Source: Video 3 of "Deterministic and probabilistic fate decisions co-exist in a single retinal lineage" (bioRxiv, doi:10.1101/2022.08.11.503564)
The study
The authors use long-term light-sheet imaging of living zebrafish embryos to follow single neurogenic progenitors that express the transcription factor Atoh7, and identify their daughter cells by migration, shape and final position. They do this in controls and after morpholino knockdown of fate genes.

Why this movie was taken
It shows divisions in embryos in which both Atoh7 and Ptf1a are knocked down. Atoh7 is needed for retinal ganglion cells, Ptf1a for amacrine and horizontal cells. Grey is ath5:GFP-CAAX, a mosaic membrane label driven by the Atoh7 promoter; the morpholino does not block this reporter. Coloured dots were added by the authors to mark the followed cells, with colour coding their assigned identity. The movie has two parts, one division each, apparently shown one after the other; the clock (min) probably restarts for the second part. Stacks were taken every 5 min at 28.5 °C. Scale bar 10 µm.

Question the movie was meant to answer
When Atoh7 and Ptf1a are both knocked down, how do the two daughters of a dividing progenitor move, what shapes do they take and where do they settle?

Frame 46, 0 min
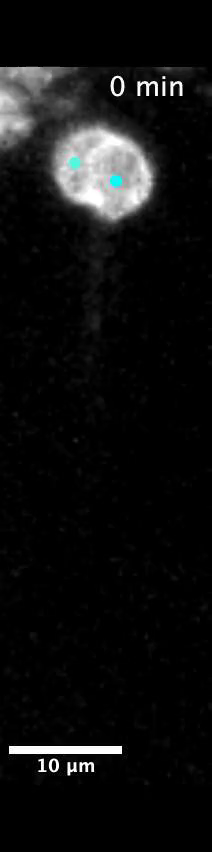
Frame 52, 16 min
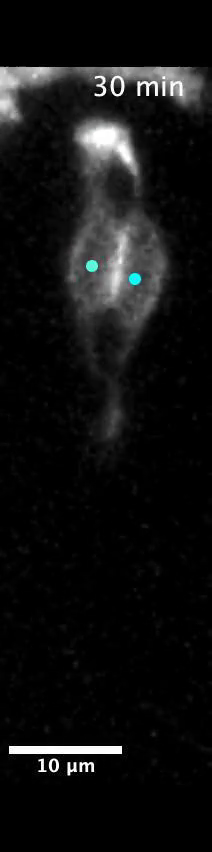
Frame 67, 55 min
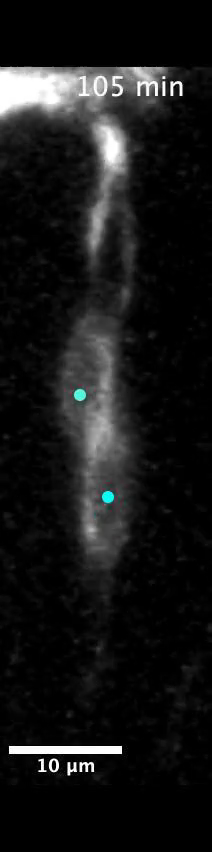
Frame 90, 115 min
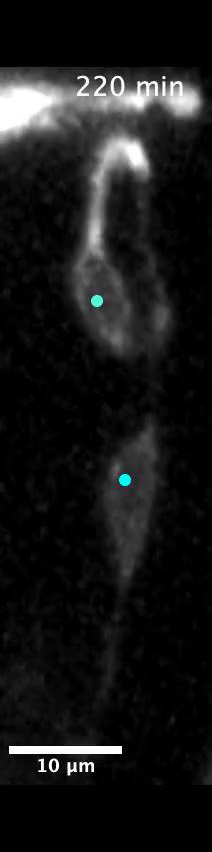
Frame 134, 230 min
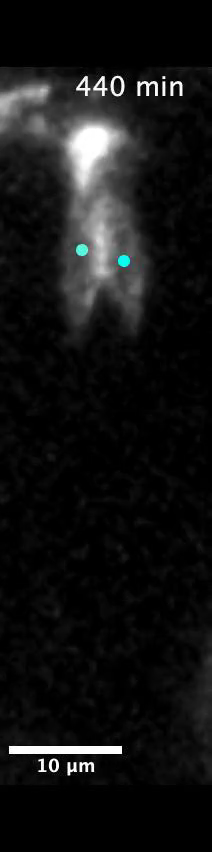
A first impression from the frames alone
An apical soma with a short basal end at about 500-600 min does not separate a photoreceptor precursor from a future bipolar cell. Seen: the second pair's bipolar-labelled sister climbed to within about 9-12 µm of the apical end by 410-510 min and her basal process shrank to about 10 µm by 480 min. Only later did she show a deep terminal (about 625 min) and move her soma basally (after 700 min). The first pair's clip stops near 595 min, when one sister was slipping basally and had drawn out a tapered basal end about 8 µm long. Inference: at a comparable age the two cells look alike, so the symmetric photoreceptor label may be premature for that sister. Bipolar precursors passing through the photoreceptor zone would inflate photoreceptor counts after knockdown. Against this, neither first-pair sister showed the long, persistent process the bipolar-like cell had earlier.

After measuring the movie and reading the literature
Future bipolar cell briefly resembles a photoreceptor precursor
In the one zebrafish cell shown that was later called a bipolar cell, after knockdown of two fate genes, the cell body first stayed just under the outer retinal surface for about three hours and for about half an hour showed no visible inward process, so for that time its position and outline alone did not set it apart from a neighbouring clip's photoreceptor precursor, although its whole track did.

What cannot be tested comes first: no fate marker was imaged in these tracks and the first pair's clip stops near 600 min, so sister A's identity stays open.

The movements described are real. The single bipolar-labelled daughter dives to 50 µm with a long branched process, then climbs back. From 450 to 645 min her soma lies mostly 8-14 µm below the apical surface; after 700 min it descends, reaching 25 µm at 910 min. Her process shortens gradually, is not visible at 545-575 min, and is clearly measured again by 630 min. The gap could be partly an imaging effect. In the other division, A rests at 5.6-6.3 µm at 500-545 min, then slips to 9.8 µm with a tapered base of about 8 µm. Sister B stays at about 5 µm.

So 1 of 2 sisters overlaps 1 of 1 bipolar cell in depth and visible basal length, for about half an hour. A line test that detects the bipolar cell's straight thread finds nothing convincing below A, but it would miss a faint or bent one. A snapshot does not separate these two cells.

The inference that A's label is premature is not established. Against it, neither sister had the long early process, and all three double-morphant precursors came to 4-6 µm whereas the bipolar cell never rose above 8 µm. Basal threads or tapered ends occur in 2 of 3 control precursors. For it, A's slip of 4.2 µm in 50 min is larger than in the three controls (1.8-2.6 µm) and the other double-morphant precursor (2.9 µm), so I cannot call it normal. A and B also settle late (440 and 470 min), like the bipolar cell (475) and unlike four other precursors (140-300), though a control montage shows another late returner (Fig. S1B).

The paper pictures the bipolar cell's apical phase (Fig. 3H), omits bipolar cells from its trajectory plot (Fig. 1B), and lets tracking end at final position or distinct morphology. I found no test of tracking length. If short tracks inflated precursor counts, late divisions should show more precursors; the plotted share instead is flat and then dips near 46-47 hpf (Fig. 4B). That is weak but contrary evidence.

Horizontal cells are known to enter the photoreceptor layer temporarily, so this is a new case of a known kind, in one cell. I put 17% on A being a future bipolar cell and 13% on a material bias. Re-scoring existing tracks by last frame would decide the bias; crx and vsx1 reporters would settle identity.

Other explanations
1. A is a future bipolar cell labelled too early: about 17%. For: largest PRpr slip (4.2 µm), late return, clip ends about 100 min before the stage at which the bipolar soma went down. Against: soma at 5-6 µm at 500-550 min, no detectable thread, no earlier long process.
2. A is an undecided or non-canonical apical cell, as the authors report after Prdm1a knockdown: about 5%. For: Video 2 cell. Against: different knockdown and process history.
3. Other or dot error: about 3%.
Separate question, whether the bipolar cell's process-free gap is an imaging effect (thread outside the projected sub-stack or too dim): about 40%. For: thread bends away at 505-535 min, contrast changes near 600 min. Against: gradual visible shortening from 390 to 480 min. If true, she differs from A more, which weakens the reader's inference.
Swap of the bipolar dot with the bright neighbour: about 5%. For: dim signal after 545 min. Against: continuous dot track; two separate threads at 625-670 min.

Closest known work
Nearest opened: PMC4529032 (passages), Chow 2015, zebrafish: 5 of 22 immature horizontal cells enter the photoreceptor layer before settling in the INL. Same: a non-photoreceptor passes through the photoreceptor zone. Left as new: one bipolar-labelled cell from a double-knockdown Atoh7 progenitor doing so, with a short process-free interval.
PMC8356022 (opened, passages): mouse photoreceptor nuclei move apically fast and drift basally repeatedly. Same: basal slip by true photoreceptors. Different: species, stage; does not prove A's 4.2 µm normal here.
PMC6562337 (opened, passages): cites Morgan 2006 (not opened) for retraction of apical and basal processes in developing mouse bipolar cells. Different: regeneration, fixed tissue.
PMC5568747 (opened, passages): Otx2+ mouse cells choose photoreceptor or bipolar fate through Blimp1/Prdm1. No live position or shape.
PMC2683830 (opened, passages): zebrafish vsx1/vsx2 time-lapse; no apical return of a future bipolar cell in the passages read.
Searches 18, 19, 29 gave no closer report. The journal version, and papers remembered on PRpr bidirectional migration and vsx1 progenitors, were not found or opened.

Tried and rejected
Threshold ridge trace of the basal process: unreliable at 500-540 min (neighbour) and after 600 min (dim thread); replaced by the line-integral test, itself limited where the thread bends. Statement that A's slip lies within the control range: withdrawn after a check. PRpr share of 48-67%: misread, corrected. Late return as a bipolar marker: not relied on, one pair, and Fig. S1B shows a late control PRpr. Brightness: not comparable between parts. Division: one control PRpr has divided by 560 min; no first-pair cell divides by 600 min, not decisive. Held frames at 340 min in Video 1 counted once.

